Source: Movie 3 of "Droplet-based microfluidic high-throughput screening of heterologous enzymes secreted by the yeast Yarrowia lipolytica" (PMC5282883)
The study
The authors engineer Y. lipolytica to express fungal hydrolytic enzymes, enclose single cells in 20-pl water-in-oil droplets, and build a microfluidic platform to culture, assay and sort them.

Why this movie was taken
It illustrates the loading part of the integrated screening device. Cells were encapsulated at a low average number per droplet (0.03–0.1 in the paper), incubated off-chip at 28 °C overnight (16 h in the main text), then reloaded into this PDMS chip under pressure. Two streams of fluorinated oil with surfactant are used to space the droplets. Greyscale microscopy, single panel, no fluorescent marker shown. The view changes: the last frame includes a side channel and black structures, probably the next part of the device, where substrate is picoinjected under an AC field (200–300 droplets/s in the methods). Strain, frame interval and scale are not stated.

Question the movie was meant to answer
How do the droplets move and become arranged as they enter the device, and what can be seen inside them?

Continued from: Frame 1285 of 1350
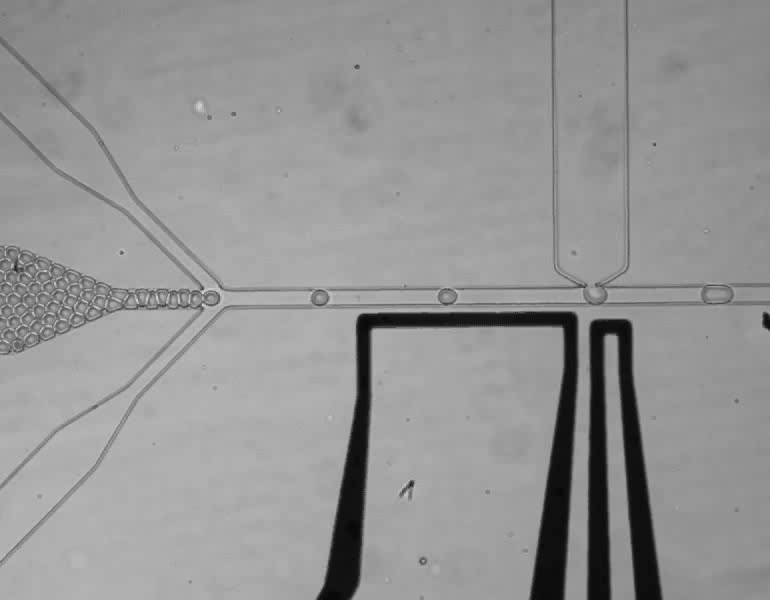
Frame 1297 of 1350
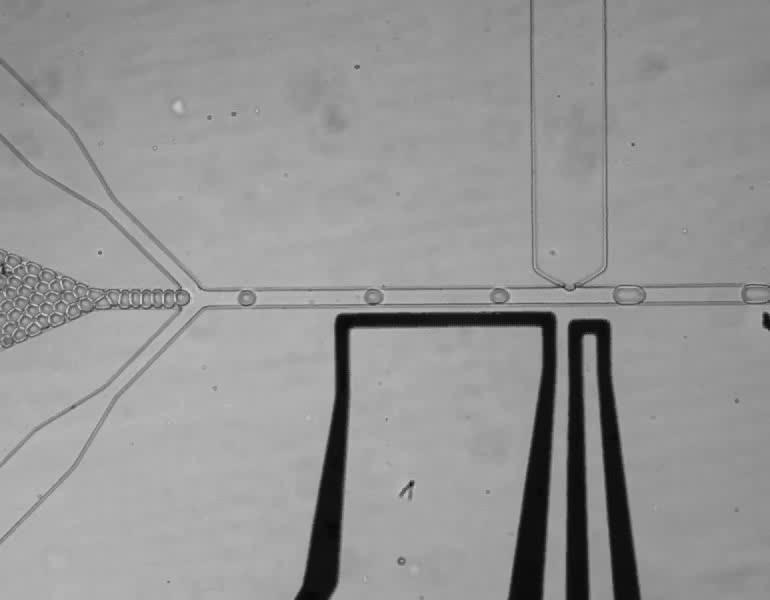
The injector now gives each incoming droplet one dose. The droplet that hung from the nozzle is released as an enlarged plug, the substrate retreats to a small meniscus, and the next droplet fuses, stretches into a teardrop and is carried off in turn. Dosed plugs downstream follow at nearly the same spacing as the small droplets upstream, roughly seven undosed diameters, so no droplet appears to be skipped or joined to its neighbour. No free substrate droplets appear between them either, consistent with interfacial tension holding substrate back until the field opens a droplet's interface. One-to-one dosing matters because each enzyme signal must remain traceable to one clone.

The droplets arriving here look empty, so no second culture reaches the nozzle after the one just dosed. In the taper, a clear colony near the upper wall and a darker droplet near the lower wall, perhaps holding fainter contents, advance a little over half a droplet width toward the neck, and their exit order is still undecided.

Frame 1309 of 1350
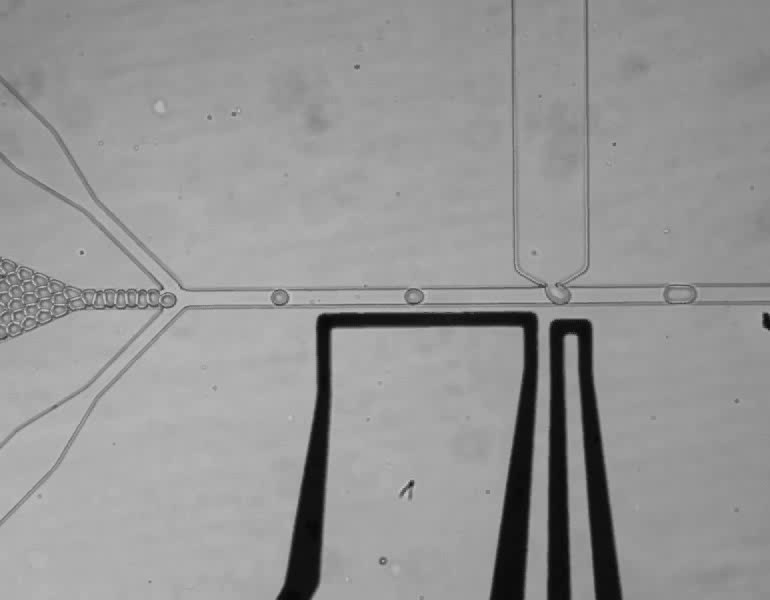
The injector repeats its one-droplet, one-dose cycle, and this interval catches fusion at a relatively early stage. A clear droplet first joins the substrate through a slanted open neck while it is still about as wide as undosed droplets. Later another hangs from the nozzle, broader and leaning downstream. Filling therefore probably overlaps with transport: substrate enters through the opened interface while oil flow drags the droplet away, until the neck pinches off.

Between these events the substrate is back to a small meniscus and a released plug lies just past the nozzle, already blunt at both ends, so interfacial tension restores its shape quickly. Plugs still cover about twice the outline area of undosed droplets, supporting uniform dosing. Outlet spacing lengthens slightly although the neck stays single file, so spacing probably depends on small changes in oil or droplet flow as well as packing.

The two occupied-looking taper droplets leave view as the picture pans, so their exit order remains unseen, and only empty-looking droplets reach the nozzle in this interval.

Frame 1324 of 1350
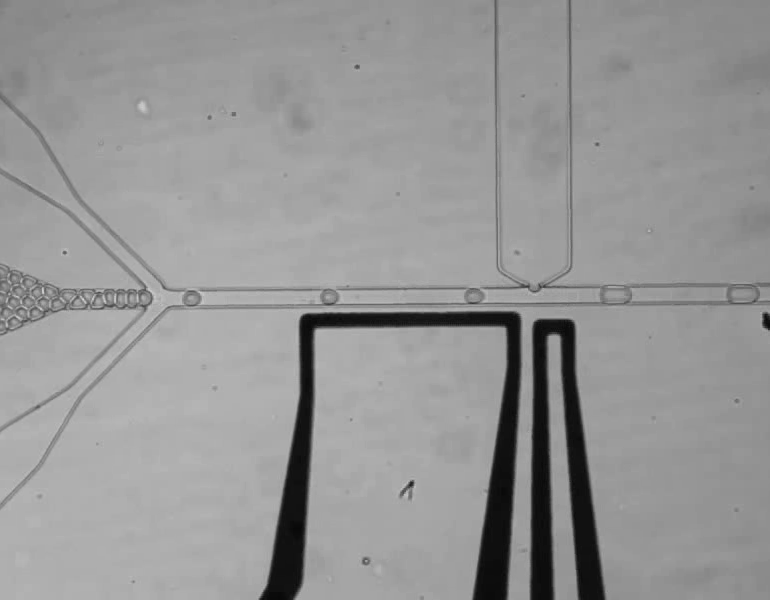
The injector keeps dosing each microculture droplet once, and the whole cycle recurs here. The droplet that hung from the nozzle gives way to an enlarged, tail-free plug just downstream, while the substrate retreats to a small meniscus. Another droplet approaches, joins the substrate at the nozzle while little wider than undosed ones, and later a second plug lies just past the nozzle. These are probably successive droplets caught at different phases.

The dosed plugs follow one another slightly more closely than the small droplets upstream, by about a tenth. Passing at the same rate, they must be travelling a little slower, probably because a plug that nearly fills the channel moves near the mean flow speed, whereas a small droplet rides the faster central stream. They stay separate, and their still similar sizes again favour uniform dosing.

The neck turns from single file to partly staggered without interrupting the train. All droplets passing the nozzle look empty, so the one dosed culture seen earlier is not yet joined by another.

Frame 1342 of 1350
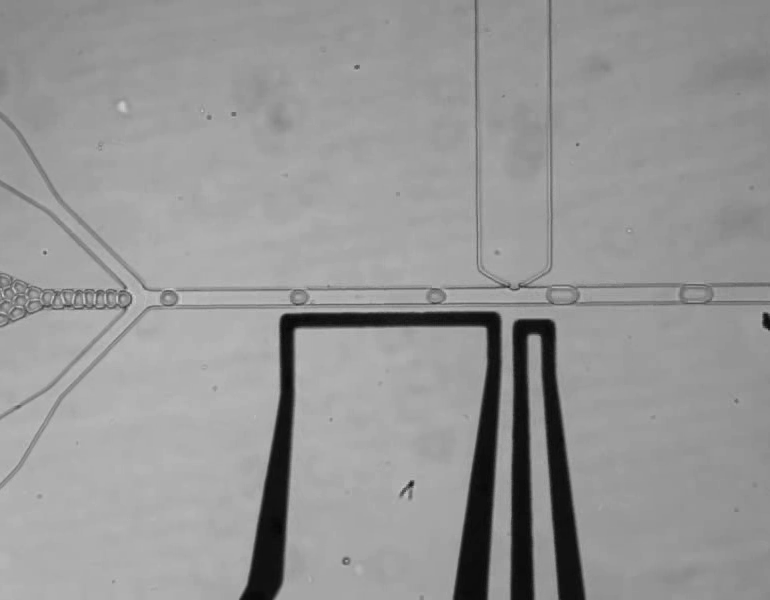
The injector completes further doses, and the substrate meniscus follows the cycle. It is smallest just after an enlarged plug leaves and bulges farther out as the next droplet arrives, probably because steady pressure refills the nozzle while interfacial tension holds the liquid back. One clear droplet reaches the bulge, and another is later seen as a long teardrop, its thin tail still joined to the nozzle. Afterward a droplet hangs there by a thicker neck, and finally a blunt plug sits just downstream. These are probably successive droplets at different phases.

Plugs here sit about as far apart as the undosed droplets, whose spacing has shortened slightly, so any slowing of the plugs is small beside the uneven release of droplets at the junction.

The neck returns to single file. All droplets past the nozzle look empty, so no further culture is dosed in this interval, and no enzyme reaction is shown.

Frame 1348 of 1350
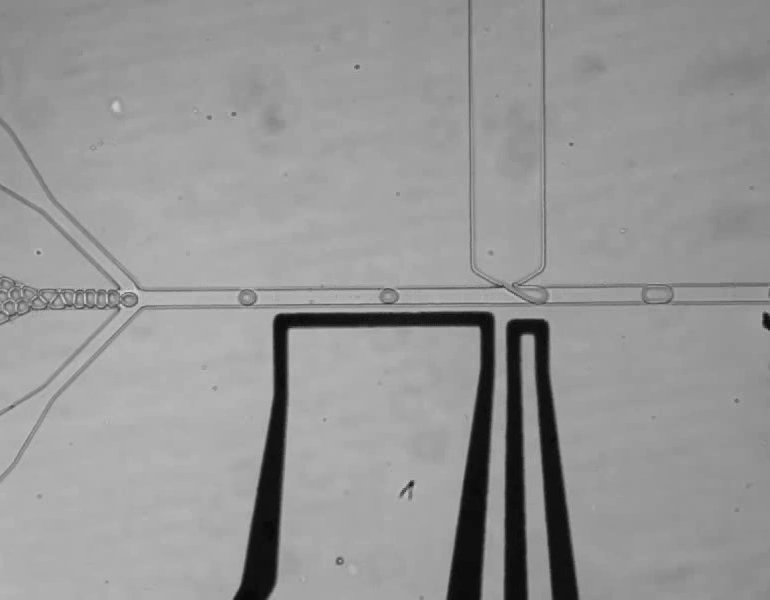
The injector goes through another dosing cycle as the movie ends. The substrate meniscus bulges into the channel as a clear droplet arrives with its own outline still intact. Next, a droplet appears joined to the substrate and drawn into a teardrop, its tail still open to the nozzle. This order again fits fusion only once the droplet lies at the nozzle, probably opened by the field, with oil flow then stretching the neck toward pinch-off. The two stages may belong to different droplets.

Released plugs stay enlarged and separate. They are briefly about a tenth closer together than the undosed droplets, which again suggests that plugs travel slightly more slowly, though uneven release remains possible. The neck turns partly staggered without stopping the train.

Every droplet here looks empty. The movie therefore shows yeast cultures kept apart through loading and spacing, and substrate added to many empty-looking droplets and to one droplet that carried a culture. The enzyme reaction that should follow remains inferred.

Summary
Droplets made from single founder cells keep each clone together with the enzyme it secretes. The loading device passes these microcultures one at a time to substrate addition. The frame interval is unknown, so times are frame numbers. At frame 1 the droplets are already packed hexagonally, mostly clear, with roughly fifteen dark clumps, probably yeast colonies. They arrive from both inlet arms and advance down the main channel almost as a plug, at a steady eight to nine droplet widths per 171 frames, mostly keeping their neighbours. Slippage occurs mainly at the inlet bend and the taper, where order gives way to a zigzag or single file; a pair that shared the whole channel is split in the taper (frames 685–856), and one oil gap heals inside the array (about frame 180). Spacing oil then releases droplets singly. Occupied droplets emerge intact, and as the view pans (from about frame 950) they are followed toward the nozzle. Injection became probable at 1210. By 1261–1348, droplets repeatedly fuse with the substrate, stretch into teardrops and leave as plugs of about twice the outline area. At 1279 the droplet being dosed carries a yeast culture. The cycle fits field-driven opening of the interface; the field itself is not visible, but the study's picoinjection movie, which shows the same cycle, is described as using an AC field.

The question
The movie answers the arrangement question clearly. Droplets enter packed hexagonally, reorder in the taper, pass through the neck as staggered wedges or single file, and become a spaced train at the oil junction. Frames 1, 856 and 1156 show this; frames 1144–1210 show occupied droplets released singly. It answers the contents question only partly. Most droplets look empty, while a minority contain dark clumps, visible in frames 1, 856 and 1210. Their scarcity fits the loading density, but individual cells, viability and clonal origin cannot be confirmed. Frames 1261–1348 show dosing mostly of apparently empty droplets, with one culture-bearing droplet caught joined to the substrate at 1279. It leaves view almost at once, and no enzyme reaction is shown.

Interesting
First, some clumps look elongated or branched and others compact (frames 1, 856). Y. lipolytica has a known propensity to filament and aggregate (PMC11197222), so it may be filamenting in some droplets, which could affect secretion. Confidence is low to moderate, because tumbling changes outlines. High-magnification imaging of immobilised droplets, with a wall stain, would test it.

Second, clumps differ in apparent size, and none visibly disperses in the taper, in the neck or while its droplet is joined to the substrate. Founders may differ in lag or growth, and daughters may stay attached, so enzyme signal could partly report biomass. Confidence is moderate for cohesion and low for biomass, since orientation and focus matter. Time-lapse growth in droplets, plus a constitutive fluorescent reporter to normalise activity, would test it.

Third, dosing roughly doubles droplet outline area (frames 1261–1348), so cultures such as the one dosed at 1279 would be substantially diluted, perhaps altering pH, osmolarity and enzyme concentration. Enlargement is well supported; its effect on yeast is a guess. Droplet volume could be measured with a dye, and viability and activity compared across dose volumes.

